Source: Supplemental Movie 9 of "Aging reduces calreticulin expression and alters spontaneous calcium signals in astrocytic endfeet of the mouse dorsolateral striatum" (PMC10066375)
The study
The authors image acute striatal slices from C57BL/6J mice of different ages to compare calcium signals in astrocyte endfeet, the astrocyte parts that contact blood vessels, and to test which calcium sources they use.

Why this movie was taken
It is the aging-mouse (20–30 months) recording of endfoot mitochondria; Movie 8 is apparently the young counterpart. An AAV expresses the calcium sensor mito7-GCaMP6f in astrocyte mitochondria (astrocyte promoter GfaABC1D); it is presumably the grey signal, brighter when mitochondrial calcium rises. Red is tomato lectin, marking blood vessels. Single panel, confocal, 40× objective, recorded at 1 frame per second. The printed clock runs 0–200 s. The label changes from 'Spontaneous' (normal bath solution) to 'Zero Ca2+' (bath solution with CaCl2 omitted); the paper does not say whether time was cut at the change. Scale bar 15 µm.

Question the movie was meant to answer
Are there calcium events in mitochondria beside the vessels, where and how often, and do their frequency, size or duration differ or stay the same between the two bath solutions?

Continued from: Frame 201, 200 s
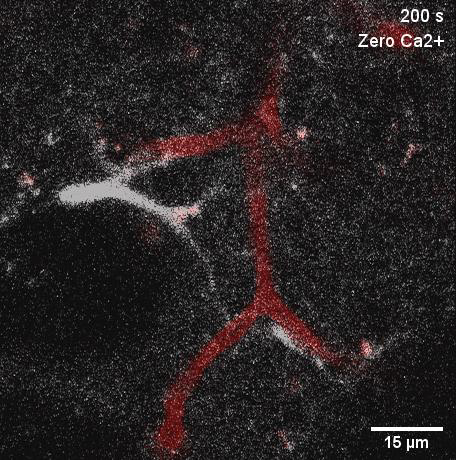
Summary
This astrocyte contacts several striatal capillaries through branches from a thick process, and its mitochondria load calcium in repeated episodes. Cytosolic rises probably come mainly from endoplasmic reticulum release; in astrocytes generally, the uniporter takes up calcium and sodium–calcium exchange exports it (PMC10478152).

In normal solution, mito7-GCaMP6f falls from an elevation already under way at 0 s. A second starts in the far endfoot (16–18 s) and at the branch point (19 s), reaching the thick process by 34 s; mid-capillary (37 s), upper-capillary (40 and 54 s) and lower (44–61 s) endfeet then fire in turn. A third starts in the connecting process and upper-capillary contact at 75–77 s, then loads the lower endfoot (84 s) and thick process (89 s).

After the label changes at 100 s, a fourth elevation runs outward to the endfoot (111–124 s). A fifth loads the thick process but not the endfoot (139–154 s), which then fires largely alone (158–170 s). A sixth starts at the upper-capillary contact (186 s), recruits nearly the whole visible arbor by 194 s, and is unloading at 200 s.

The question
Partly answered. Mitochondrial calcium events do occur beside vessels: at the lower fork, on the upper capillary, at mid-capillary and at a wall spot on the upper vessel junction. The lower endfoot, the clearest site, was above half height at about 20–36, 44–61 and 84–99 s in normal solution, plus one event under way at 0 s, and at 116–126, 159–170 and 191–200 s in zero calcium, the last cut off. Omission did not abolish events, and their number is similar. Complete events were shorter in zero calcium (10–11 against 15–17 s) and somewhat brighter. Whether omission caused this is not shown: this is one cell with few events, near-saturated display, a time cut at 100 s, unknown washout and no chelator. The lectin layer is a still image, so vessel responses cannot be judged.

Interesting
1. The starting site moves: far endfoot and branch point (16–19 s), connecting process and upper-capillary contact (75–77 s), upper capillary then connecting process (111–113 s), branch point (140 s) and upper-capillary contact (186 s). Several release sites may compete, with direction set by local recovery. Fairly sure of the last two; 1 s sampling limits the others. Local sources could also include plasma-membrane entry or mitochondrial release, both reported for astrocyte microdomains (PMC8533159). Test with faster paired cytosolic and mitochondrial imaging, IP3R2 deletion and a permeability-pore blocker.

2. The endfoot can be uncoupled from the cell: it does not respond at 144–154 s, then fires at 158–161 s, and its inward relay fails by 170 s. It also fills from its far part before the thread arrives at 84 and 190 s. This could let single vessel contacts be regulated separately. Fairly sure of the pattern, unsure of the mechanism. Test with local IP3 uncaging at varied intervals while imaging capillary diameter live.

3. The thick process stays loaded longer than thin endfoot compartments (about 40 s in the second elevation and 19 s in the fifth), perhaps from longer cytosolic rises, more mitochondria or slower export. Moderately sure, since saturation exaggerates duration. Test with lower gain, a mitochondrial volume marker and sodium–calcium exchanger block, comparing young mice to see whether age matters.

